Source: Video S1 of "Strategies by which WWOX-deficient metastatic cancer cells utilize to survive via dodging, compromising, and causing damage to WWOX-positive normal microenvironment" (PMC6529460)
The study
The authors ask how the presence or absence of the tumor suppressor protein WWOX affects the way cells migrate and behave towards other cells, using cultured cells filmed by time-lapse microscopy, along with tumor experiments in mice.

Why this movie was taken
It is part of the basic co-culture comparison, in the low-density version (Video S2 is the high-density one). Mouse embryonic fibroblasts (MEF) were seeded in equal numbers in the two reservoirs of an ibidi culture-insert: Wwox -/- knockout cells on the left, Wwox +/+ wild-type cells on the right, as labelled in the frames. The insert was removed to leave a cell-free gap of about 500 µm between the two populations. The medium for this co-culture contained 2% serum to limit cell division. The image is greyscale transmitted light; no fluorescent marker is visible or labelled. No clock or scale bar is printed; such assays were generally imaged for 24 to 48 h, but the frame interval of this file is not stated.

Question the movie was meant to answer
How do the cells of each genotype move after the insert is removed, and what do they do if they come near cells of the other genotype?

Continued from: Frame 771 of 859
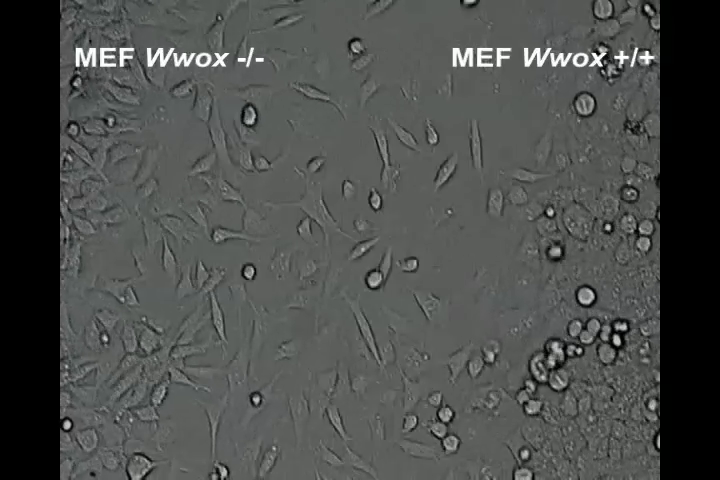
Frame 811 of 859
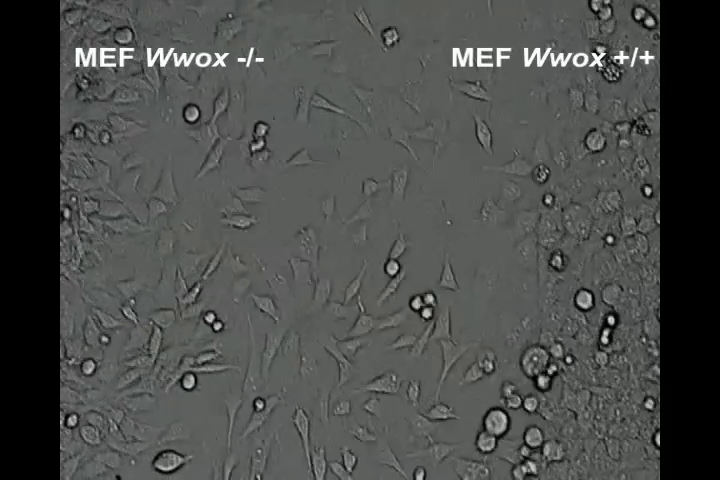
The knockout population is refilling the lower gap by crawling and division. Beside the wild-type margin, one of the two daughters ahead of the edge has probably stretched into a spindle and then a branched shape without leaving its place. Knockout spindles came up to its rear for a few images and then moved off, while a compact knockout cell stayed a short distance away. Farther up, another knockout spindle lingered along the wild-type edge without visible contact. Such dwelling argues against immediate repulsion, though neither genotype invades the other.

Several knockout spheres split and at least one pair respread. Near mid-gap, a large cell, probably knockout, rounded quickly, stayed spherical, then yielded three bodies, suggesting tripolar mitosis. A granular cell of uncertain origin lower down rounded as fast but stayed whole until a smaller sphere appeared against it, by unequal division or a neighbour's arrival.

The wild-type margin remains fixed. The upper barred cell split, confirming metaphase, and its daughters and the earlier tight cluster flattened in place. Beside the shrinking bead mass, a vacuolated or granular cell has swollen, probably degenerating. The long-rounded cell remains undivided.

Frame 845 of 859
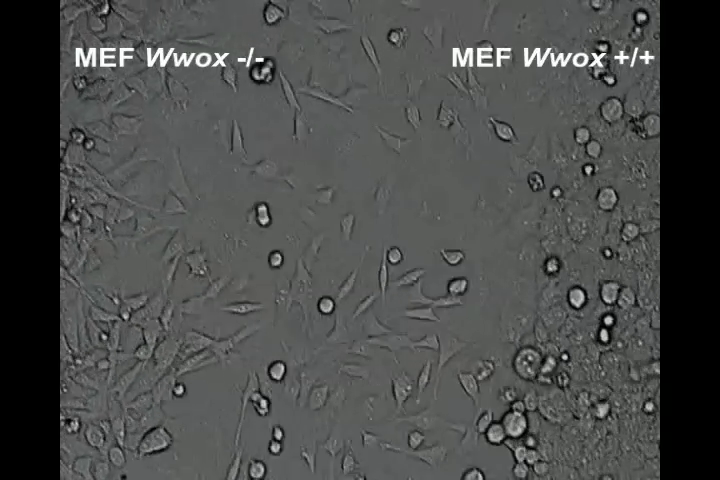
The knockout population is still turning divisions inside the gap into crawling cells. The three clustered bodies near mid-gap stayed rounded for about half the interval, then flattened quickly into separate cells, supporting tripolar mitosis and showing its products can rebuild adhesions. A sphere beside them split, and one probable daughter is already a spindle. A triangular scout farther forward rounded and gave way to two compact cells, probably daughters. Behind them, another sphere elongated and is now pinched in two.

These additions still leave a clear strip before much of the wild-type edge. A spindle, probably knockout, now lies against or very near the lower pair of spheres. Their uncertain genotype keeps this from settling contact avoidance.

The wild-type margin remains almost fixed. An upper sphere split, but its products stay close together while nearby cells round up. The long-rounded cell is still whole, and the vacuolated cell remains swollen. The persistent separation therefore combines limited wild-type advance with knockout reversals, and cannot alone prove active repulsion.

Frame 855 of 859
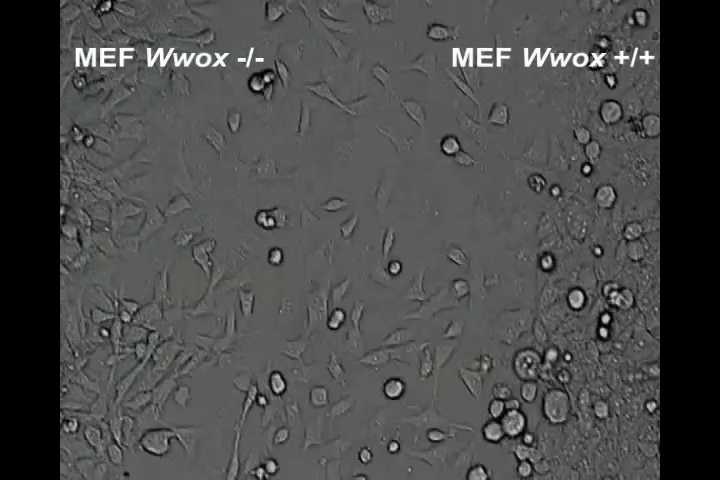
The knockout cells go on dividing and then promptly re-adhering inside the gap. The pinched cell behind the front separated into two, and one product is already flattening while the other stays bright and round. The triangular scout's two probable daughters spread almost in place, and a mid-gap sphere has now elongated and begun to constrict. A granular, flat knockout cell lower down broadened, then rounded quickly late in the interval, probably entering mitosis.

The probable knockout spindle beside the lower spheres rounded up against them instead of withdrawing. This again argues against obligatory repulsion, though those spheres' genotype remains uncertain. Higher up, the spindle near the wild-type edge shifted slightly, rounded and respread without visible contact.

At the wild-type margin, a very large flat cell drew itself into an oval, perhaps a polyploid cell preparing to divide, and a farther-back rounded cell gave several bodies. The long-rounded and vacuolated cells are unchanged. The edge still holds, and a clear strip persists along its upper part.

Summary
Wwox knockout fibroblasts colonise the gap as loose individuals, while wild-type fibroblasts stay flat and divide almost in place. No clock is printed, so times are frame numbers; each image is held for about five frames, giving roughly 165 separate exposures. By frame 91 knockout cells lay scattered well ahead of their margin. They moved by stretching, releasing and compacting, probably through unstable adhesions pulled by myosin, and often turned along the gap. Divisions among the invaders, most clearly around frame 505, added new crawling cells. Leading knockout cells neared the wild-type edge and then withdrew around frames 331 and 381, but they also reversed in open space. The clearest contact came at frames 521–541, when a probable knockout spindle touched a flat wild-type cell ahead of its margin and recoiled about 50 µm. Another scout pressed on that cell's daughters and drew back around 735–751, while other knockout cells lingered nearby (781–855). The wild-type edge barely advanced as a whole despite many mitoses and some probable apoptosis, although a few flat cells slipped off it; one moved about 70 µm, taking the gap as 500 µm. At frame 855 knockout cells occupy most of the gap, with a sparse strip persisting along the upper wild-type edge.

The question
The movie answers the question partly. The motility difference is clear: knockout cells disperse singly into the gap, whereas the wild-type margin hardly moves (frames 1, 91, 295 and 855). This agrees with separate work in which Wwox-deficient fibroblasts migrated individually and faster (PMC6637503). The difference precedes any meeting, so contact is not needed for it, although diffusible signals remain possible.

The response to the other genotype is less clear. Knockout cells repeatedly approached wild-type cells and withdrew (331, 381, 545, 751), tolerated contact with each other (431, 695), and did not visibly invade the wild-type population. In the knockout-only companion movie the two fronts met and the gap closed, so a lasting boundary is not inevitable, though density and timing may not match. All this suggests avoidance. However, clear contacts were few, similar reversals occurred in open space, collisions between invaders also cost ground (211–255), and some cells lingered beside wild-type cells. Wild-type cells showed no evident response. Tracing cells back to their margins is indirect, and one unlabelled field cannot prove recognition or repulsion.

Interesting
First, large cells of both populations apparently yielded three or more bodies (frames 255, 581, 731, 811–845), and some products respread. This could mean that polyploid cells with extra centrosomes divide multipolarly; in other work, loss of p53 made tetraploid mouse cells do so more often (PMC3208627). I am moderately sure, because neighbours overlap. Labelled histones and centrosomes, with ploidy measurements, would test it in each genotype.

Second, round wild-type cells probably had two different causes. Dividing cells split about four exposures after rounding. One large edge cell instead stayed round for about 36 exposures (391–581) and then fragmented, which fits mitotic arrest followed by death. Others were apparently round from the first frame, riding over the flat cells; two shrank to remnants (431, 581) and one remained whole at 855, which fits poor attachment better. Live DNA and cyclin B reporters with a caspase sensor would separate these.

Third, knockout cells sometimes recoiled toward their rear (381, 545) and sometimes rounded near their former front (645). Which adhesions fail first may set direction, making travel erratic. The shape changes are clear, but the mechanism is a guess. Paxillin imaging, traction-force microscopy, mild myosin inhibition and WWOX re-expression would test it, with genotype-specific labels and reversal counts in matched knockout-only cultures separating intrinsic reversals from avoidance.

